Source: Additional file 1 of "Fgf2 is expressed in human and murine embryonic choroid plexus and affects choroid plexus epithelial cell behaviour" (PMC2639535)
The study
The choroid plexus epithelium secretes cerebrospinal fluid into the brain ventricles. The authors take fourth-ventricle choroid plexus cells from E12.5 CD-1 mouse embryos and culture them in Matrigel, a three-dimensional matrix in which they form fluid-filled spheres called vesicles. They test what added Fgf2 does to these cells.

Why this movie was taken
It is the control, without added Fgf2, for a companion movie of cultures grown in 10 ng/ml Fgf2. The vesicles had been grown for 8 days in Matrigel. Greyscale time-lapse through an inverted microscope, one panel, no fluorescent marker described. The caption says two days of filming; the frame interval is not stated for this file (1 h for the companion). A small clock at lower left, hard to read, shows negative times that seem to run from about -60 h or earlier to about -1 h, which does not fit two days exactly. No scale bar.

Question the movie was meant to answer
How do established vesicles behave over time in culture without added Fgf2?

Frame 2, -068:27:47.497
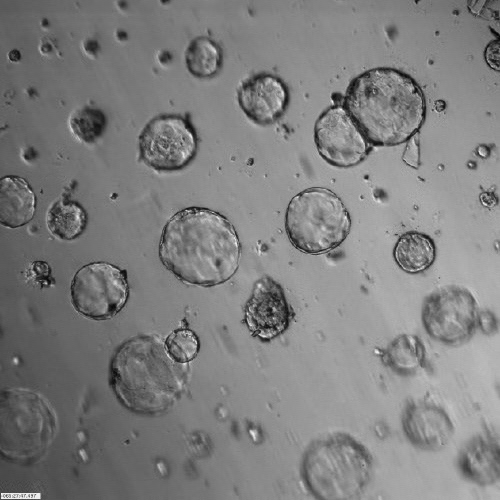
Choroid plexus epithelium is a single polarised cell layer that moves ions, chiefly Na+, Cl- and HCO3-, from its blood side to its ventricular side, with water following by osmosis partly through aquaporin-1; tight junctions limit back-leak. In Matrigel, dissociated embryonic cells rebuild this layer as a closed sphere, probably with the basal side against the laminin-rich matrix and the apical side facing the lumen, so secreted fluid is trapped. A vesicle's size then reflects secretion set against leak, wall tension and cell number. This control asks how that balance runs over time without added Fgf2, although Matrigel and the cells may supply some growth factor themselves.

After 8 days most cells here are already organised into vesicles. The larger ones are nearly round, with a thin double-contoured rim around a translucent interior, as expected of an epithelium stretched over fluid under pressure. Smaller vesicles look more granular, probably with thicker walls and less lumen, and one dense, irregular cluster shows no clear lumen. Two touching vesicles keep separate lumens, or so their intact shared boundary suggests. Blurred spheres lie at other depths in the gel. One frame cannot show whether any vesicle is actively secreting.

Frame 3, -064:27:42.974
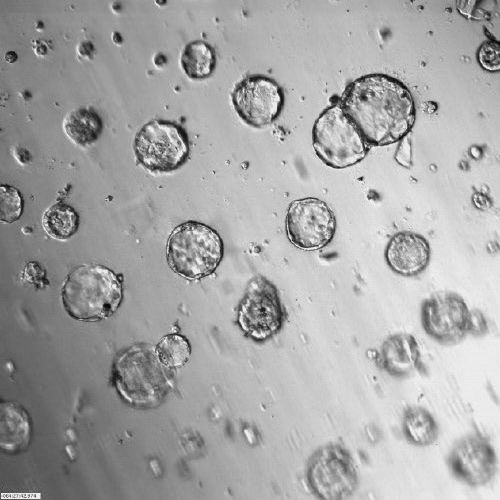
Many of the larger vesicles lose luminal fluid together, within about one hour: the steady drift of the clock's minutes and seconds puts the previous frame near -65 h, not -68 h. The large central vesicle shrinks by nearly 30% in diameter, or about two-thirds of its volume if spherical, and its neighbour on the doublet side by over a fifth. Several large defocused vesicles lose roughly 15 to 30%, though focus makes these less certain. Their rims now look thicker and their interiors coarser, as expected when the same cells relax from a stretched sheet into a taller, more crowded one.

The smaller vesicles, the smaller doublet partner and the vesicle with the dark inclusion hold their size. Debris in the gel keeps its spacing to within 1%, so the gel itself did not contract. Several losses in the same hour, just when the field and lighting also shift, suggest a shared disturbance such as handling, temperature or medium, to which stretched walls were probably most sensitive; junctions may then have leaked locally. Independent leaks remain possible. The deflated vesicles stay closed and rounded, so their epithelium could reseal and refill.

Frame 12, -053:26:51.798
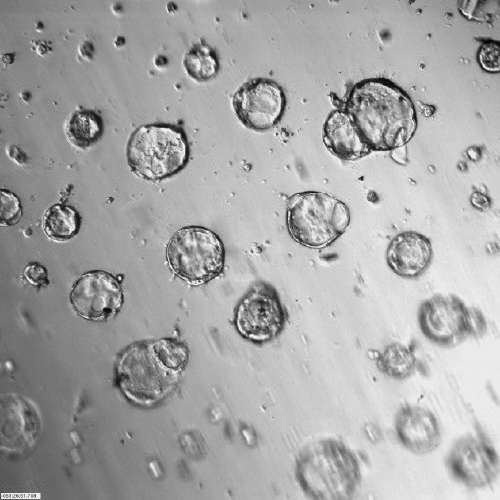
The deflated vesicles refill, so this epithelium still secretes without added Fgf2 and can close its leaks. The central vesicle regains nearly 15% in diameter within about five hours, then loses almost all of that gain in small downward steps. Its neighbour toward the doublet expands steadily to roughly 1.6 times its earlier volume if nearly spherical, bulging on one side where the wall probably yields most.

Meanwhile, other vesicles fail, each at its own time. The vesicle with the dark inclusion loses about a quarter of its diameter within one hour and regains roughly half of the lost volume; the smaller doublet partner collapses within two hours and recovers only slightly. The larger doublet partner and two defocused vesicles dip later. This fast fall and slow rise resembles the burst-and-heal cycles proposed for other fluid-filled epithelia, though stretch can also raise leakage without any break (PMC13571819). Reduced secretion alone fits less well.

The small vesicle touching the large defocused one comes to lie within a shared outline as the larger one deflates. Their walls are probably merging, but an internal boundary remains, so joined lumens are not shown and overlap in depth is possible.

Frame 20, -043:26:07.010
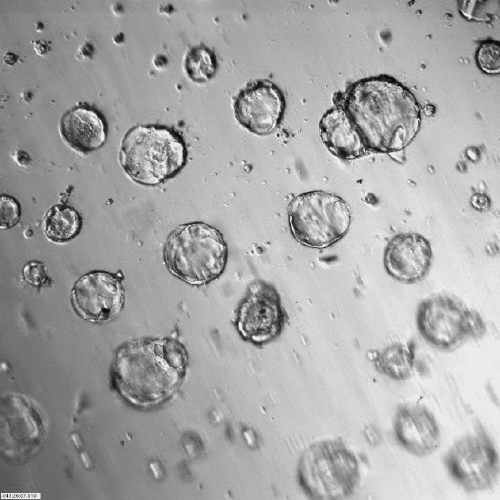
Net filling now prevails in several vesicles, so these epithelia trap fluid faster than they leak it over these ten hours, still without added Fgf2. The dense vesicle at the upper left gains about a quarter in diameter, roughly doubling its volume if spherical, mostly in the second half. That is probably too fast for cell division alone; ion-driven water entry with wall stretching fits better. The central vesicle regains about 10% in diameter, and the larger doublet partner swells modestly. The neighbour's one-sided bulge rounds out, as if tension had evened along its wall.

Filling is not universal. The vesicle with the dark inclusion stays nearly constant, so inflow and leak are probably balanced there. The small vesicle above it swells for several hours, then gives most of that back, consistent with a minor leak.

In the vesicle pair sharing an outline, the smaller compartment narrows against one side. An internal boundary persists, so joining of the lumens remains unproven.

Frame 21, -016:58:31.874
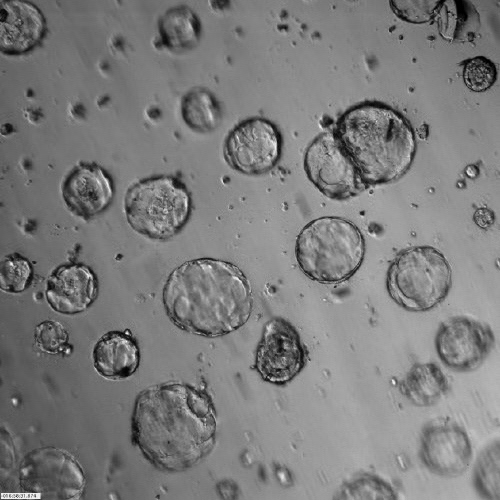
Filling outpaces leakage in most vesicles over these 26 hours, so the epithelium still accumulates fluid without added Fgf2. The central vesicle gains about a third in diameter, roughly doubling its volume, and is now slightly wider than when first seen, so it has regained everything it lost in the early drop. The smaller doublet partner and several small vesicles also enlarge, while the central vesicle's neighbour gains only about 12% and the vesicle up and left of the central one hardly any. The central wall remains thin as it spreads over more lumen. Over a day, division could add cells, but none is visible here; continued ion-driven water entry probably supplies most of the volume. With only the endpoints, brief collapses could be missed.

The dark-inclusion vesicle instead shrinks by over a tenth in diameter, so leak or weak secretion wins there. The dense cluster barely changes, as expected without a sealed lumen. The vesicle beyond the central one's neighbour gains about a third in diameter and shows a second inner contour, perhaps an infolded wall or an overlapping vesicle. The shared-outline pair keeps its internal boundary. All shift and rotate together, so the gel moved, not the cells.

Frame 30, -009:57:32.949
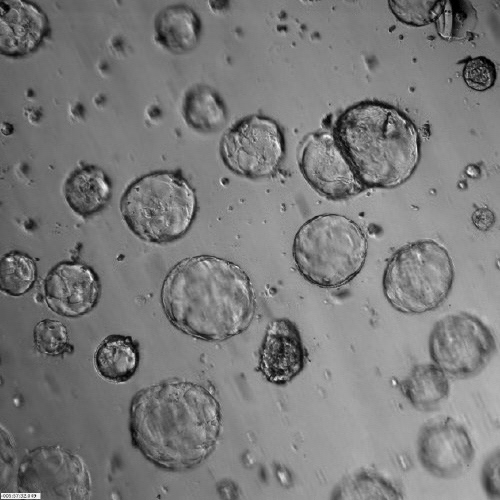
Most vesicles keep filling, and some of their internal walls are probably opening as they do. The clearest case is the vesicle beyond the central one's neighbour: its inner ring shrinks over a few hours, then fades away, while the outer wall expands by about a tenth and never collapses. This fits an inner compartment emptying or opening into the main lumen, or an infolded wall flattening, better than an independent vesicle at another depth. A thin crescent along one side remains. In the shared-outline pair the small compartment elongates and then loses its closed outline, leaving a short ridge that still juts into the lumen, as if the partition had parted; their lumens have probably joined.

The blurred vesicle nearest the culture's edge widens by about 30%, roughly doubling its volume, the fastest clear filling here. The central vesicle and its neighbour gain about 7% in diameter, and the vesicle up and left of the central one about 12%, or some 40% in volume, as its wall rounds out; the vesicle beside the doublet gains as much. The doublet keeps its partition. The dark-inclusion vesicle swells briefly, then falls below its starting size, so leakage again exceeds secretion there.

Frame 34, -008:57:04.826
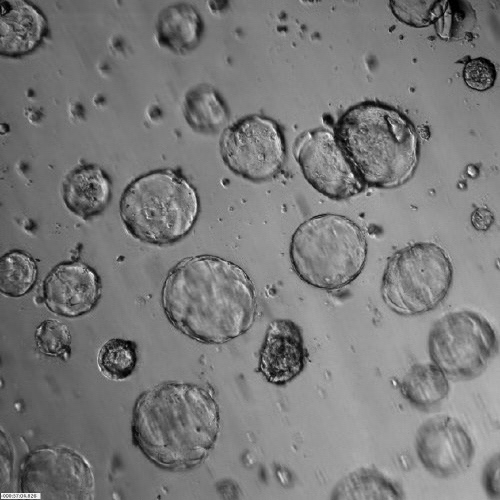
Filling slows but still wins in most vesicles over about five hours; the clock's steady drift puts the previous frame near -6 h and this one near -1 h. The central vesicle gains about 2-3% in diameter, and its neighbour and the vesicle up and left of it about 4-5%. These epithelia therefore still seal and secrete without added Fgf2, with pressure probably nearing what their walls and leaks allow.

Pressure finds a weak spot in the doublet: the smaller partner pushes out a thin-walled pouch at its free end, while the partition persists. A local herniation of the wall fits, although an inflating side compartment is possible.

Not every vesicle gains. The dark-inclusion vesicle loses about a tenth of its diameter gradually, its wall thickening as its lumen narrows; a slow leak or failing secretion fits better than a sudden break.

In the vesicle beyond the central one's neighbour, the vanished inner ring does not return, but the crescent already present along one side widens with little change in overall size. The shared-outline pair shrinks slightly and gains a similar crescent, while the ridge left by its partition is gone. Slack wall buckling inward would explain both crescents, although focus contributes.

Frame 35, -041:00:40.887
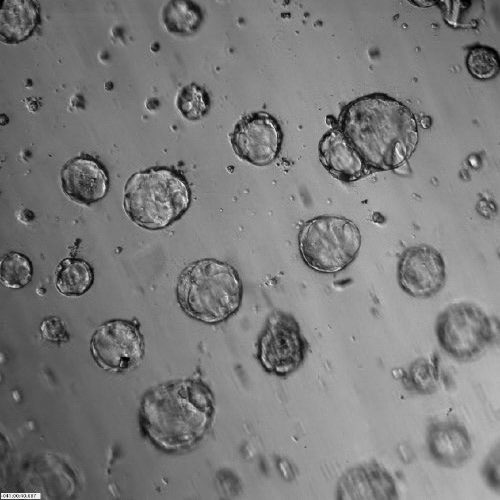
By its clock, this frame steps back to an earlier stage, so the smaller vesicles are not a collapse. The central vesicle returns to about its size near -43 h, and the dark-inclusion vesicle is large again with its compact inclusion, reversing changes already described.

Read forward from here to the previous frame, most epithelia accumulate fluid without added Fgf2. The central vesicle gains about 40% in diameter, nearly tripling its volume if spherical; its neighbour roughly doubles, and the smaller doublet partner also swells. The dark-inclusion vesicle loses about a quarter of its diameter as its wall thickens, and the dense cluster barely changes.

At this earlier stage several walls show thick rims and inner folds, notably in the smaller doublet partner and the central vesicle's neighbour. These are largely smoothed out later, so filling probably unfolds and stretches slack epithelium, supporting the infold reading. The drift in the clock's minutes suggests the previous frame was near -1 h, so this growth probably took about 40 h.

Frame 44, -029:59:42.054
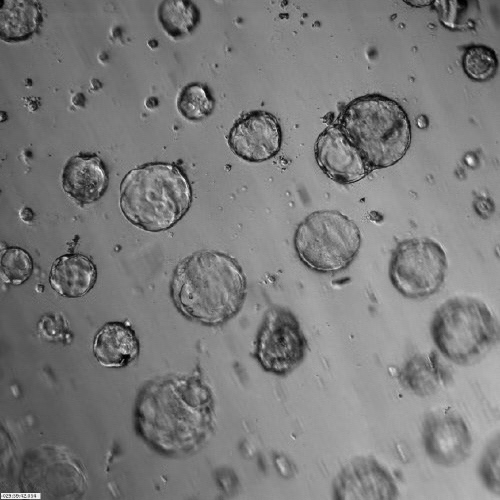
Secretion without added Fgf2 still outpaces leakage in most vesicles. Over these eleven hours the central vesicle and the vesicle up and left of it gain about 10 to 12% in diameter, and the central one's doublet-side neighbour about 5%. The vesicle beyond that neighbour and the small one above the dark-inclusion vesicle grow fastest, by nearly 20%, so they gain well over half their volume if spherical. The rise is gradual, as expected for ion-driven water entry, and no divisions are visible. In the central vesicle the broad inner contour shrinks to a small crescent, and the neighbour's inner fold vanishes as it rounds up, so slack epithelium is probably being unfolded first.

The dark-inclusion vesicle holds its size until the final hour, then loses about 15% in diameter, roughly 40% of its volume. This sudden drop fits a wall break, so the slow leak or weak secretion I proposed for its decline looks incomplete.

In the doublet, the smaller partner fills while the larger shrinks slightly. Their persistent partition argues for separate fluid balances. The bright wedge at the larger partner's edge is a stiff, sharp-sided fragment that lay beside the doublet from the start; it has turned and shifted, so it says nothing about fluid volume.

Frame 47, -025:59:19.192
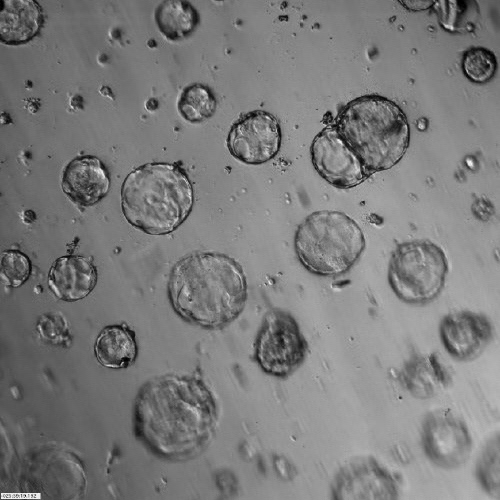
One epithelium fails while others keep filling, still without added Fgf2. The blurred vesicle nearest the culture's edge, beyond the central one's neighbours, loses about a quarter of its diameter within two hours, more than half its volume if spherical. Its outline becomes darker and lobed, and it shows no clear refilling over the next two hours. Adjacent vesicles keep their focus and size, so a local wall break is likelier than a focus shift or reduced secretion. The dark-inclusion vesicle also shrinks slightly, then holds, so its leak and inflow are probably near balance.

The central vesicle's doublet-side neighbour gains about 5% in diameter, and the smaller doublet partner continues swelling behind its intact partition. The vesicle beyond that neighbour enlarges slightly while its inner contour sharpens into a ring, so my slack-wall infold explanation now looks less secure; an inner compartment remains possible. In the shared-outline pair, the small compartment flattens as the whole rounds up, probably pressed by the larger lumen, although joining is not shown.

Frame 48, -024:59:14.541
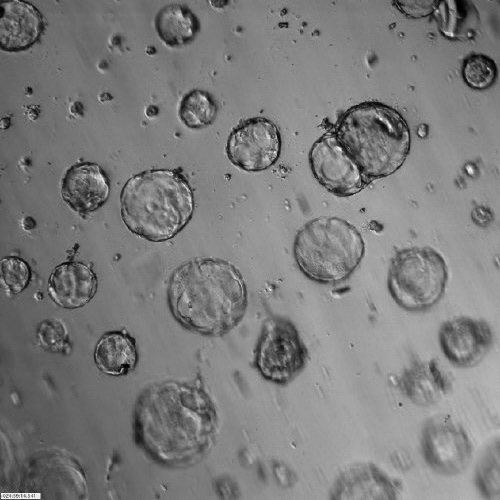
Secretion and leakage nearly balance over this hour: the central vesicle, its doublet-side neighbour and both doublet partners keep their diameters within measurement error, with the field moving together as the gel drifts. The blurred vesicle that failed earlier stays dark and lobed without refilling, so its wall has probably not resealed well, or its cells no longer secrete enough.

Internal relief changes faster than volume. In the larger doublet partner a sharp bright-and-dark wedge reappears near the outer wall without measurable shrinkage. It is most likely the same stiff fragment turning from edge-on to tilted, rather than a fold of epithelium, so it carries no information about the lumen. The vesicle beside the doublet loses a rounded inner contour, also at constant size.

In the shared-outline pair, the small compartment shows a fuller, clearer outline again, which weakens my suggestion that the larger lumen was progressively flattening it and gives no sign that the lumens have joined.

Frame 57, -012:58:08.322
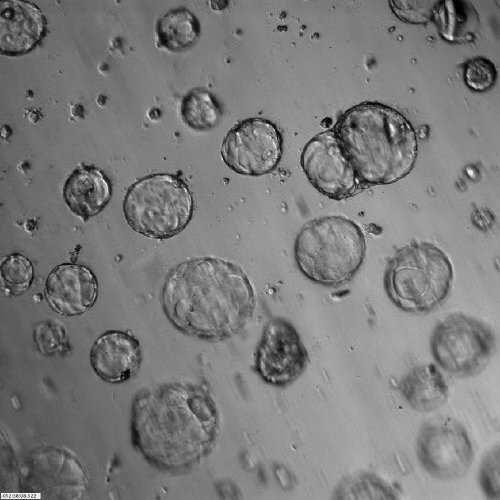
Slow filling, abrupt loss and repair now run side by side in this epithelium, still without added Fgf2. The vesicle up and left of the central one swells slightly, then within a single hour, near -20 h, loses nearly 20% of its diameter, about half its volume if spherical. It then refills gradually, regaining about half of the lost width by the end, while its neighbours keep growing throughout. That fast local fall and slow recovery again fits a leak that opens and reseals. The central vesicle gains over a tenth in diameter, gradually, as do the larger doublet partner, the vesicle beside it and the dark-inclusion vesicle; the central vesicle's doublet-side neighbour barely changes.

The blurred vesicle that had stayed dark and lobed is now about 20% wider, rounder and more translucent, so I was wrong that it had probably failed to reseal or secrete enough.

Beyond the central one's neighbour, the outer wall expands while a closed inner ring sharpens late. Filling should flatten a slack infold, so an inner cyst or compartment is likelier, although focus contributes. The shared-outline pair's small compartment also sharpens into a separate ring, so its lumen has not joined the larger one by this hour.

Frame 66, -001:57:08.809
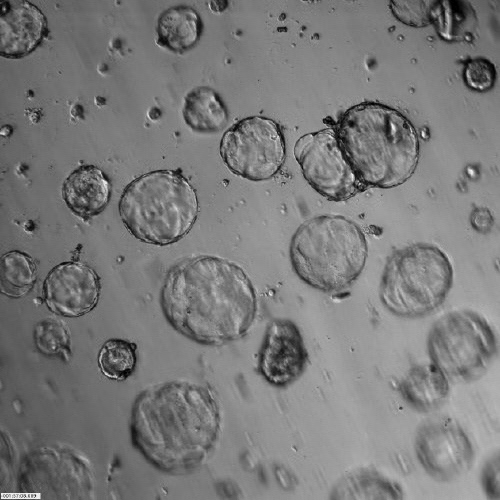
Most vesicles keep inflating through these eleven hours without added Fgf2. The vesicle up and left of the central one gains about 13% in diameter, nearly half again its volume if spherical, so it has recovered fully from its earlier drop. The blurred vesicle nearest the edge also widens markedly. The central vesicle's doublet-side neighbour gains about 8% and the central one only about 5%.

The dark-inclusion vesicle instead loses about a quarter of its diameter, over half its volume, steadily over many hours as its wall thickens. A slow leak or failing secretion fits better here than a break.

The smaller doublet partner pushes out a thin-walled pouch at its free end, growing gradually without collapse. Pressure is probably herniating a weak patch of wall, though an inflating side compartment is possible.

Beyond the central one's neighbour, the inner ring shrinks and fades, and the shared-outline pair's compartment loses its boundary. By the clock these are the same hours, seen at another focal depth, that I described between -17 and -1 h, so these are the same events, not repeats. Because ring and compartment vanish at both depths at about the same time, loss of focus alone is unlikely, and opening into the main lumen is the better guess.

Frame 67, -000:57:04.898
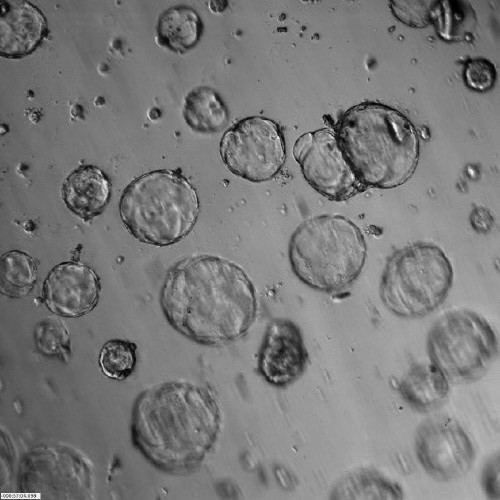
Volume barely changes over this last hour: the central vesicle, its neighbours, the dark-inclusion vesicle and both doublet partners keep their diameters within measurement error, and no wall breaks. This need not mean secretion has stopped, because the recent gains of about 5 to 13% over eleven hours would mostly be too small to see in one hour.

The smaller doublet partner keeps its thin-walled pouch, now set off by a slightly deeper notch and a clearer inner contour at its base. A ridge of less yielding wall probably holds that neck while pressure supports the bulge, though a separate compartment remains possible. In the larger partner the stiff fragment tilts again at constant vesicle size, so it moves independently of fluid volume.

The clock matches that of the last frame in the earlier run to within a fraction of a second, so both show this same final moment at two focal depths. Without added Fgf2, then, most vesicles end inflated and intact, while a few remain shrunken.

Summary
Choroid plexus epithelium forms closed spheres that trap the fluid it secretes, so vesicle size reflects inflow against leak, wall tension and cell number. Near -65 h, within about one hour, many larger vesicles deflated together; the central one lost nearly 30% of its diameter. A shared disturbance is likely, since field and lighting shifted at the same moment. Later collapses came one vesicle at a time. By -53 h some were refilling while others fell. From -41 h to about -1 h gradual filling prevailed: the central vesicle's volume grew about 2.7-fold, if spherical, and it finished about 14% wider than at the start. Folded walls smoothed as lumens expanded, and no divisions were visible. A blurred vesicle collapsed near -28 h and later refilled; the one up and left of the central one lost half its volume in an hour near -20 h and recovered fully. The dark-inclusion vesicle ended with about a quarter of its first volume, and the dense cluster never inflated. Filming was interrupted between -43 and -41 h, and the last sixteen hours appear twice, at two focal depths.

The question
Largely answered for this field. Without added Fgf2, established vesicles pulse: they fill over many hours, drop within one or two, and refill, and most still end larger than at -41 h. Added Fgf2 is therefore not required for filling, although Matrigel or the cells may supply growth factors. Pulsing is not special to the control either: the companion's caption calls both cultures highly pulsatile, and four of five vesicles measured there, in Fgf2, also dropped abruptly. The movie cannot separate secretion from cell proliferation or wall stretch, and one field per condition cannot show what Fgf2 changes.

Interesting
1. Vesicles collapse within an hour or two and refill slowly, mostly out of step. Other fluid-filled epithelia also oscillate; one model has the barrier burst and heal, while others raise leakage by stretch or oscillate without rupture (PMC13571819). Local loss and refilling are well supported; the route is a guess. Luminal dextran with labelled ZO-1, filmed every few minutes, would reveal leaks. Ouabain or bumetanide should slow refilling, but in choroid plexus they must reach the luminal face (PMC8941821), so they would probably have to be injected into the vesicle.

2. Neighbours diverge: from -41 to -1 h the dark-inclusion vesicle shrinks while the small vesicle up and left of it more than triples in volume. Dying cells, weak polarity or a different cell makeup could explain this. The divergence is clear, its cause unknown. Staining the same vesicles for aquaporin-1, Na+/K+-ATPase, ZO-1 and cleaved caspase-3 would test it.

3. Contact has different outcomes. The doublet keeps its partition, and its smaller partner herniates a pouch late, while the shared-outline pair's small compartment loses its boundary at both focal depths, briefly leaving a ridge. Matrix trapped between walls may prevent joining. Fusion is probable but not proven; confocal imaging with laminin staining and dye injected into one lumen would decide.

